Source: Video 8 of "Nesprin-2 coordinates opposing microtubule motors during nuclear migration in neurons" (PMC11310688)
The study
The authors use cultured mouse cerebellar granule cells and cell lines to study how Nesprin-2, a nuclear envelope protein, relates to the microtubule motors dynein and kinesin-1 in migrating neurons.

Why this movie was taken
It is an inducible cargo assay in cultured granule cells. Peroxisomes carry PEX-mCherry-FKBP; adding rapalog (at 0 min) couples them to an FRB-fused protein: truncated active kinesin-1 (Kif5B), the N-terminal part of the dynein activator BicD2, or a Nesprin-2 fragment lacking its KASH domain (SR48ΔKASH). The file seems to join several one-hour clips of different cells, probably one per construct; their order is not certain, and the clock should restart with each. Top: merged image, magenta presumably peroxisomes, green showing the cell (exact green marker not stated for this movie). Bottom: apparently the peroxisome signal alone, in black on white. Frames every 30 s for 1 h; scale bar 5 µm.

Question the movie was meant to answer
How do peroxisomes move and where are they distributed in the neuron after coupling to each construct?

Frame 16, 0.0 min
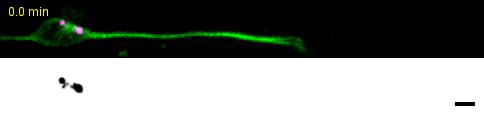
This cultured granule cell is a small bipolar neuron, and its peroxisomes are waiting in the soma to be coupled to a motor; the title card that opens the movie reads "Kif5B", so that motor should be active kinesin-1. A long process of roughly 55 µm leaves one side of the cell body and ends in a slightly splayed tip, probably a growth cone, while a thinner process leaves the opposite side. Both are packed with microtubules in such neurons. In axons the plus ends point mostly outward, so kinesin-1 carries cargo toward the tip and dynein carries it back to the soma; other processes can have more mixed polarity.

Peroxisomes make a good test cargo because they normally move little over long distances. Rapalog will bridge FKBP on their membrane to the FRB-fused construct. Active Kif5B should drive them outward and BicD2 should recruit dynein to pull them inward. The open case is the Nesprin-2 fragment, which lacks its nuclear membrane anchor, so any transport would reveal which motors it can engage.

At time zero the peroxisomes sit in two main clusters in the soma, toward the base of the long process, and none is detectable in either process. This is the baseline at the moment of coupling, and with Kif5B the prediction is that the soma empties toward the process tip.

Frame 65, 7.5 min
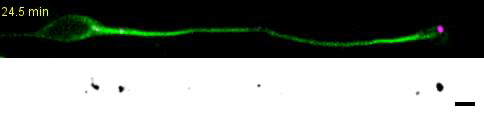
Kif5B is carrying peroxisomes out of the soma, and they collect at the growth cone, as expected where most microtubule plus ends point outward. Faint puncta appear in the process by 4 min on the movie's clock and one sits at the tip by 10 min. Another can be followed, if it is the same one, leaving the soma at about 8.5 min and covering some 55 µm by 14 min, then slowing before it nears the tip at about 20 min. By 24.5 min the tip holds the largest cluster and a few small puncta remain along the shaft.

The soma releases its cargo in steps. Its two starting clusters first draw together at the process base, largely merging at 6.5 to 15 min, and a piece then breaks away at 15.5 to 16 min and parks in the proximal shaft, 8 µm ahead. Both remnants shrink by 24.5 min, as would follow if they shed peroxisomes one by one. The piece that parks shows that coupling to kinesin does not guarantee a long run; opposing dynein or crowding may hold it.

The process also lengthens to nearly 90 µm, mostly before 12.5 min, but growth alone would not carry peroxisomes out of the soma.

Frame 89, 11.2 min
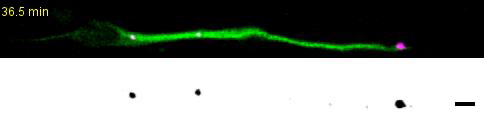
The neuron moves forward while its long process shortens, and the Kif5B-coupled peroxisomes stay concentrated at the distal end. At 26.5 min the growth cone reaches past the cargo, and by 28.5 min the cluster is at the new front. The process then retracts with that cluster still at its tip. Soma advance (roughly 8 µm from 24.5 to 36.5 min) and tip withdrawal together shorten it from nearly 90 to under 70 µm. Its proximal half thickens late, probably as cytoplasm shifts into it during the soma's advance.

The two proximal clusters differ. The inner one keeps pace with the process base. The outer one shifts outward to 31 min, then falls back about 3 µm until the two lie only 2 µm apart at 32.5 min. One cluster then sets off again and moves about 17 µm outward by 36.5 min, some 10 µm of it in the last minute and a half. Remaining small puncta are mostly distal.

Net outward transport therefore persists, but in bursts separated by long waits. The fallback suggests that endogenous dynein still competes, or that the attachment slackens, even on cargo loaded with active kinesin-1.

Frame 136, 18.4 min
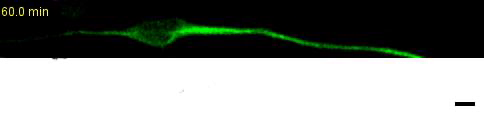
Kif5B finishes clearing the soma: the last two proximal clusters each travel the length of the process. The outer one breaks into puncta from about 37 min that run roughly 50 µm in 8 min and catch up with the tip cluster by 45 to 46 min. Meanwhile the process tip withdraws until about 41.5 min, then grows back about 18 µm, with the main cluster at its front throughout.

The inner cluster waits at the process base through 44.5 min and creeps about 11 µm outward by 51 min. It then runs some 48 µm in 4 min, about 0.2 µm/s, and is lost distally by 56 min. Unloaded single kinesin-1 motors move at roughly 0.6 µm/s in vitro (PMC9545524), so even this fast phase is probably slowed by drag, short pauses or opposing dynein. By 60 min barely a trace of peroxisome signal is left in the soma or proximal process.

The soma itself advances about 15 µm toward the process. After 47 min the distal process reaches beyond the field, so the tip cluster has gone out of view, not dispersed. No peroxisomes collect in the trailing process, so in this cell kinesin-1 drives them almost entirely toward the leading tip.

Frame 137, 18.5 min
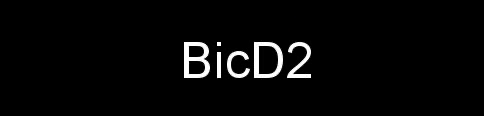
No cell is in view here: a title card reading "BicD2" separates the clips, so there is no new transport to report. It names the next clip, just as the opening "Kif5B" card named the neuron whose peroxisomes have just cleared outward. That neuron is therefore the reference for kinesin-1.

In the next neuron, rapalog should couple peroxisomes to the N-terminal part of BicD2. In other work, this fragment escapes the autoinhibition of the full-length adaptor and links dynein to dynactin, producing a processive minus-end motor. If minus ends are focused near the centrosome, peroxisomes should leave the processes and gather into a tight cluster beside the nucleus. Since peroxisomes may already start in the soma, as in the first cell, the response could be compaction rather than long travel. Mixed-polarity microtubules could still let dynein carry some outward.

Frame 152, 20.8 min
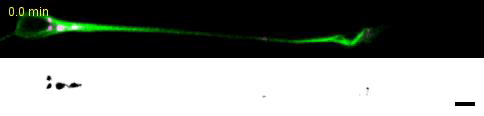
This is a different granule cell, presumably carrying BicD2 as the card indicated, and at time zero it gives the starting distribution, not a response. Most of its peroxisomes already sit in the soma, in two small puncta and two larger clumps spread over roughly 8 µm from the front of the nucleus into the base of the long process. In many migrating granule cells the centrosome lies in this region, so dynein may have little distance left to carry them.

Unlike the first cell, this one also has a few faint peroxisomes far out: one more than halfway along the roughly 80 µm process and a couple near its kinked tip. They are the most informative cargo here. If BicD2 engages dynein, they should travel back to the soma while the somatic clumps draw together. None is detectable in the thin trailing process.

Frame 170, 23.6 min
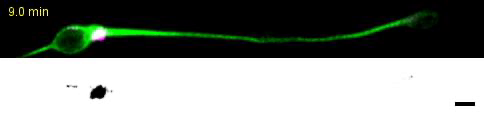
Dynein recruited by BicD2 is probably gathering the peroxisomes toward a focus of microtubule minus ends just ahead of the nucleus. By 1.5 min the four somatic groups have become two clumps, which touch and part before joining by 4.5 min and rounding up into one compact mass by 7.5 to 9 min. This is the reverse of the first neuron, whose clusters broke up and emptied outward. Brief focus loss at 0.5 min makes early brightness unreliable, but not these positions.

The few distal peroxisomes fit minus-end transport even better. The mid-process punctum shifts roughly 9 µm toward the soma by 3 min, then is lost. Those in the growth cone first ride about 10 µm outward as it advances. Then a faint punctum waits just behind the growth cone at 6.5 to 7 min and, if it is one and the same, runs some 43 µm toward the soma by 8.5 min, reaching about 0.6 µm/s. The process does not shorten, so drag cannot explain it. Only a trace remains at the tip.

The soma advances about 10 µm, mostly after 4.5 min, and the mass keeps its place ahead of the nucleus, perhaps held near the centrosome, which is not labelled here. A few peroxisomes lag along the nuclear edge as the nucleus moves past.

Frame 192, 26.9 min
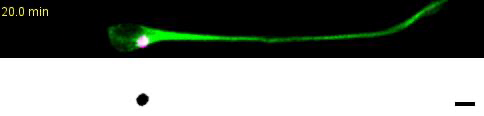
Dynein-BicD2 finishes gathering the peroxisomes, and the neuron then carries them as one mass as it migrates. The stragglers along the nuclear edge are gone by 11 min on the movie's clock, with a few specks at the rear of the mass suggesting they joined it. It is a smooth sphere by 20 min, and only intermittent, barely detectable specks appear near the growth cone.

The soma and mass move forward in unequal steps. Between 14.5 and 16.5 min the soma advances about 4 µm while the mass moves less than 2 µm, so the nucleus closes in on it. From 18 to 20 min the mass then jumps about 5 µm and reopens some of the gap. This alternation resembles two-stroke migration, in which the centrosome leads and the nucleus follows, and would fit cargo held near the centrosome. Fine strands around the nucleus converge on the mass and may be microtubules.

The trailing process disappears by 16.5 min, probably retracted into the soma.

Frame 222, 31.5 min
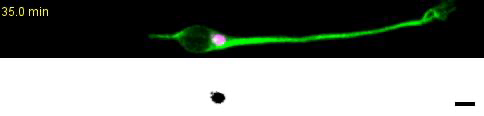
The BicD2-coupled peroxisomes stay in one mass at the front of the nucleus while the neuron migrates about 18 µm in 15 min. That fits continued dynein-driven retention at a minus-end focus, probably near the unlabelled centrosome. The mass changes shape slightly, but sheds no lasting peroxisomes into either process.

From 20 to 22.5 min on the movie's clock, the mass stretches along the migration axis and moves nearly 4 µm, about twice as far as the nucleus; the nucleus catches up by 25 min. After that the two advance more evenly, so the earlier two-stroke alternation weakens.

A thin trailing process reappears. Its tip barely moves until about 30 min while the soma pulls away, so it was probably drawn out from an attached rear rather than grown backward; it then follows the cell.

The leading process shortens to about 60 µm as the soma advances. Its growth cone stops progressing by 30 min and shows a loop from 32.5 min, perhaps looped microtubules, as seen in other paused growth cones.

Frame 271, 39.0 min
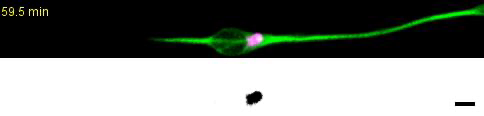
The BicD2-coupled peroxisomes end the hour as one compact mass just ahead of the nucleus, the opposite of the first neuron's emptied soma. A small group beside the mass at 43 min is no longer separate by 47.5 min, and neither process gains a lasting peroxisome population. This fits sustained dynein-driven retention near a minus-end focus, probably the unlabelled centrosome.

Migration slows roughly threefold, with the soma advancing only about 8 to 9 µm in 24.5 min. The mass is not rigidly fixed to the soma: it moves ahead until 38 min, drops back about 3 µm by 43 min, pressing against the nuclear front, then recovers. Around 55.5 min it overlaps the nucleus again, then elongates and moves about 4 µm ahead by 59.5 min, while the nucleus advances little more than 1 µm. The two-stroke-like alternation thus returns, perhaps as forward pull acts on the cargo's microtubule focus.

The growth cone loses its loop, the shaft buckles briefly, and the tip then advances out of view. The trailing process lengthens to 55 min both because the soma advances and because its own faint tip extends back about 5 µm; that tip then withdraws as the soma makes its last step.

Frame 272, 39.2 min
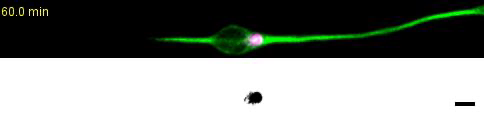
The BicD2 clip reaches its end with dynein still holding nearly all the peroxisomes at the front of the nucleus. In this last half minute the stretched mass rounds up again while its leading edge stays put, so its forward step has stopped. The nucleus moves up by less than 1 µm, beginning to close the gap, as in the earlier alternation, although so small a step cannot establish another cycle.

A few peroxisomes now form a short, loose string behind the mass, along the nuclear front. They may have been drawn out as the mass rounded up, or shifted as the nucleus pressed in, and a slight focus change could also reveal them. They do not change the outcome: similar stragglers rejoined the mass earlier, and no peroxisomes are detectable in the visible parts of either process.

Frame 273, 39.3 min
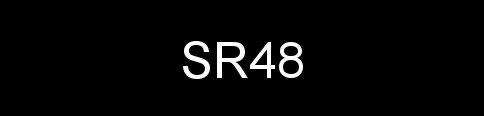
No cell is in view; a title card reading "SR48" separates the clips, naming the Nesprin-2 fragment SR48ΔKASH for the next neuron. Two references are now in place: kinesin-1 (Kif5B) clearing peroxisomes out of the soma toward the process tip, and dynein-BicD2 packing them into one mass ahead of the nucleus.

Unlike Kif5B, the Nesprin-2 fragment has no motor domain, and unlike BicD2 it is not tied to a single motor, so its cargo must rely on whichever of the neuron's own motors it recruits. In other work, this region of Nesprin-2 binds kinesin-1 through an LEWD motif that engages kinesin light chain and dynein through BicD2, at separate sites (PMC13001094), so both could sit on one cargo. Dominant kinesin-1 should send peroxisomes outward, and dominant dynein should gather them beside the nucleus. If both engage, peroxisomes might reverse direction, stretch or spread between soma and process.

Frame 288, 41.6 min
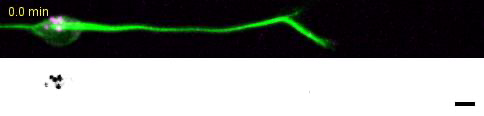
This third granule cell, presumably carrying the Nesprin-2 fragment, is at its starting point, so its peroxisome layout cannot yet be credited to any motor. Several puncta and small clumps lie within about 4 µm of each other beside and over the nucleus, with one smaller group toward the rear and a very faint one toward the process base. Unlike the BicD2 cell's peroxisomes, they mostly sit alongside the nucleus rather than ahead of it, so movement toward either the process or a minus-end focus at the nuclear front should be detectable.

The leading process runs roughly 65 µm and forks near its end into a short, thin branch and a thicker one, which holds a single barely detectable peroxisome. The trailing process extends out of view and shows none. Because this cluster is already fairly tight, compaction alone would be weak evidence for dynein; outward departures or reversals would say more about which motors the fragment recruits.

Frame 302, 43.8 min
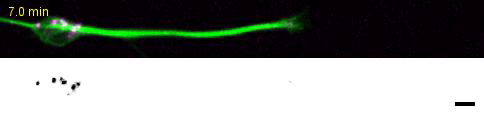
The Nesprin-2 fragment's peroxisomes are spreading apart inside the soma, which suggests that it has begun to engage the neuron's own motors. The soma barely advances, yet the cargo's spread grows from about 4 to 10 µm. One punctum shifts roughly 2 µm rearward by 4.5 min, while a clump leaves the main group by 4.5 min and reaches the process base by 6 to 7 min. Part of that clump darts about 4 µm ahead into the proximal process at 5.5 min and rejoins it by 6.5 min, a first hint of reversal.

This is unlike BicD2's early merging. The outward part probably reflects kinesin-1, although dynein could also draw the front group toward a focus ahead of the nucleus. Movement both ways could mean mixed motors, or kinesin alone following differently oriented microtubules.

The leading process retracts its thicker branch, leaving one splayed growth cone by 7 min as the shaft straightens. The faint distal peroxisome lies nearer the soma, but the withdrawing branch could have carried it, so it is not evidence for dynein.

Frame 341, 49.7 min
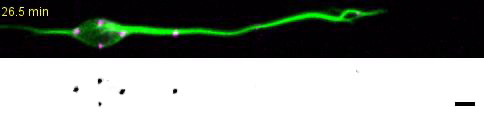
The Nesprin-2 fragment's peroxisomes now travel both ways, which suggests that the fragment engages kinesin-1 and dynein at different moments. The front clump enters the process by 10.5 to 13.5 min on the movie's clock, wavers by a few micrometres near its base, and a second punctum joins it. Both then run outward between 16.5 and 19 min, the leading one by about 15 µm, so that by 20 min they lie roughly 19 to 23 µm ahead of the soma's centre. By 23.5 min, assuming the same puncta, both have moved back about 4 and 8 µm. The leading one then heads out again, while the other stays in place until the soma front reaches it.

The reversal coincides with a soma advance of about 4 µm, but the growth cone is still extending then, so neither whole-process retraction nor field drift explains it. Changes in local microtubule polarity could still contribute.

The remaining peroxisomes spread around the nucleus, including one at the soma rear that the nucleus passes. This lies between the Kif5B and BicD2 outcomes: neither clearance to the tip nor packing into one mass. The growth cone gains about 25 µm by 23.5 min, then loops and withdraws slightly.

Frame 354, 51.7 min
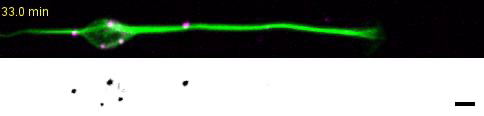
The Nesprin-2 fragment's peroxisomes reverse direction repeatedly, strengthening the case that it engages dynein and kinesin-1 at different moments. The process punctum pauses for about 3 min, then runs about 9 µm back toward the soma within 30 s, between 28 and 28.5 min, about 0.3 µm/s. It waits near the process base, makes a 4 µm excursion out and back around 30.5 min, and from 31 min heads out again, covering about 11 µm in 2 min. The soma hardly shifts and the tip withdraws only 1 to 2 µm during the inward run, so active transport is likelier than drag. The shaft buckles at that moment, however, and may contribute slightly.

The front somatic punctum crosses from one side of the soma's front to the other by 32 min. The rear one steps about 2 µm rearward between 32 and 32.5 min and so enters the trailing process, a spread not seen with Kif5B or BicD2.

The growth cone loses its loop, withdraws about 8 µm, then fans out and regains most of that length. A faint distal spot ends up beside the shaft, so it is poor evidence for transport.

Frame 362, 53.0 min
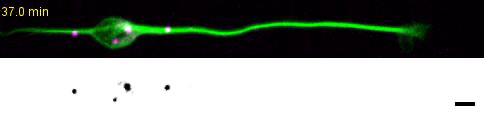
The Nesprin-2 fragment again drives its process punctum both ways, giving the clearest sign yet that it can engage opposing motors. After edging outward, the punctum runs about 10 µm toward the soma between 34 and 35 min, pauses near the process base, goes out about 8 to 9 µm by 36.5 min, then returns nearly 5 µm in 30 s. During the first inward run the shaft stays straight and the growth cone advances, so dynein is likelier than drag. The shaft bends around the later moves, which may contribute slightly.

In the soma, the two front puncta, about 5 µm apart at 33 min, meet by 35.5 min and form one clump ahead of the nucleus by 37 min. This resembles BicD2 gathering on a small scale, suggesting a dynein-favoured phase there.

The trailing-process peroxisome stays in place while the soma advances 2 to 3 µm, so after its earlier rearward step it is simply being left behind, with no motor visibly moving it now. The growth cone gains about 11 µm, mostly by 35.5 min, then slows.

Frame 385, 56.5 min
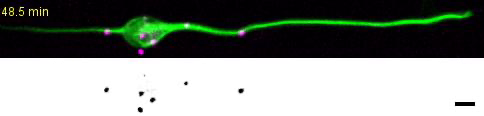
The Nesprin-2 fragment again drives its peroxisomes both ways, but now with its longest outward run yet, suggesting kinesin-1 temporarily prevails in the leading process. The main process punctum, assuming it is the same one throughout, darts about 6 µm out and 8 µm back between 37.5 and 38.5 min, edges outward, and falls back to the process base at 41.5 min. It then travels roughly 18 µm outward from 42.5 to 46 min and nearly halts at a bend in the shaft, far short of the tip. A smaller punctum is behind it from 44 min; it most likely left the front of the soma, where a similar one separates from the clump at 43.5 min.

In the soma, the front clump separates, regathers by 44.5 min and spreads again by 48.5 min, unlike BicD2's lasting mass. The bright spot just outside the soma may not belong to the cell.

The trailing peroxisome stays put until 42.5 min, jumps about 5 µm toward the soma in 1 min, slips back nearly 4 µm in the next 30 s, then advances in steps. Such reversals favour motors over steady retraction of the trailing process. The growth cone advances about 11 to 12 µm, but the soma follows by about 7 µm, so the leading process gains only about 4 µm.

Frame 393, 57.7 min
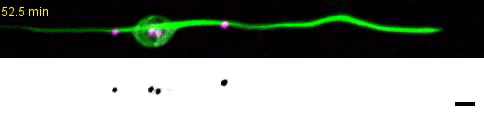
The Nesprin-2 fragment now drives outward catch-up and then a reversal, supporting its engagement of both kinesin-1 and dynein. The smaller process punctum runs about 12 µm outward between 49 and 50 min on the movie's clock and reaches the main punctum, stalled at the shaft bend, by 50.5 min. The two then appear as one larger spot that moves about 7 to 8 µm toward the soma between 51 and 52 min, then back out more than 3 µm in 30 s. Because two peroxisomes that arrived separately now reverse as one, their motors are probably acting on a shared clump.

The tip withdraws only about 1 µm during the inward run, so retraction alone cannot explain it, though the relaxing bend may help free the cargo.

The two somatic puncta alternately approach and separate without lasting gathering. The trailing peroxisome advances about 2 µm along with the soma, so it may simply be carried along. The spot outside the soma vanishes by 49 min, consistent with debris. The leading process shortens by roughly 9 to 10 µm as its distal shaft buckles.

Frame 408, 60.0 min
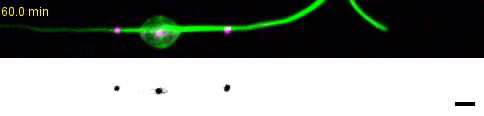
The Nesprin-2 fragment keeps its peroxisomes moving both ways to the end of the hour, supporting its engagement of kinesin-1 and dynein by turns. The process clump slips nearly 5 µm inward by 53 min on the movie's clock and recovers by 55 min, runs nearly 7 µm outward between 55 and 56.5 min, wavers by 1 to 2 µm, then returns 6 to 7 µm in a single 30 s step at 59 to 59.5 min. The outward run opposes the withdrawing tip. During the final return, the visible shaft beyond the clump barely shifts, so dynein is likelier than drag.

In the soma, two peroxisome groups meet and part repeatedly, up to 3 to 4 µm apart, and finish as one clump over the nucleus; given earlier separations, this is not yet lasting gathering. The trailing peroxisome stays put.

The soma advances only 1 to 2 µm, mostly at the end. The growth cone comes about 14 µm closer as the distal shaft arches out of view, so much of that change is buckling.

The peroxisomes thus remain divided among leading process, soma and trailing process, unlike Kif5B's clearance or BicD2's single mass.

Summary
Rapalog couples peroxisomes to a chosen protein, so their route along the neuron's microtubules reports which motors that protein provides or recruits. Each clip, named by its title card, follows one migrating granule cell for an hour; times are clip-clock times.

In the Kif5B neuron, peroxisomes leave the soma in bursts. One reaches the tip by 10 min, the growth cone holds the largest cluster by about 23 min, and the last proximal cluster runs some 48 µm outward at 51 to 55 min, leaving the soma nearly empty.

In the BicD2 neuron, dynein probably joins the somatic groups by 4.5 min and compacts them by 9 min into one mass, while a distal peroxisome runs about 43 µm toward the soma at 7 to 8.5 min. The mass stays at the nuclear front, close to where the centrosome often lies, as the soma advances.

In the SR48 neuron, peroxisomes spread within the soma by 7 min and enter the leading process by 10.5 to 13.5 min. They then reverse repeatedly, notably at 28 to 31, 34 to 36.5 and 51 to 52 min, and one in the trailing process reverses at 43 to 44 min. They finish divided among leading process, soma and trailing process, probably because the fragment engages opposing motors by turns.

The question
Largely answered for these cells. Kif5B-coupled peroxisomes move outward and collect at the tip (first clip, 10 to 55 min). BicD2-coupled peroxisomes gather just ahead of the nucleus and remain there (second clip, 0 to 9 min, then to 60 min). Nesprin-2-coupled peroxisomes move both ways and stay dispersed; the 28 to 28.5 min inward run, 42.5 to 46 min outward travel and 51 to 52 min reversal show this best.

The limits are one cell per construct and no pre-rapalog or uncoupled control. No motor or microtubule polarity is labelled, so dynein and kinesin-1 are inferred in the Nesprin-2 cell. The study's COS7 movies support that inference: peroxisomes stay clumped near the nucleus when the kinesin-binding LEWD motif is mutated (to LEAA), and disperse toward the periphery with the other mutant, presumably altered in the dynein site.

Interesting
1. The BicD2 mass sometimes steps ahead before the nucleus catches up (18 to 25 and 55.5 to 59.5 min). It may follow a centrosome that moves in two strokes. Confidence is moderate. Label the centrosome and nucleus, and correlate their steps with the mass.

2. The SR48 clump stalls at a shaft bend until about 51 min, then reverses as the bend relaxes. Bends might hinder cargo or change which motors prevail, or motor forces might bend the shaft. It also reversed in a straight shaft (34 to 35 min), so a bend is not required. Confidence is low, from one cell. Track cargo with labelled microtubules in straight and bent shafts, and bend processes mechanically.

3. Soma migration differs: roughly 50 µm per hour with BicD2, if the field stayed fixed, against about 25 µm per hour with both Kif5B and SR48. Cargo might divert motors from the nucleus, but ordinary variation is likelier at this sample size. Confidence is very low. Compare many cells before and after rapalog, including an FRB-only control.

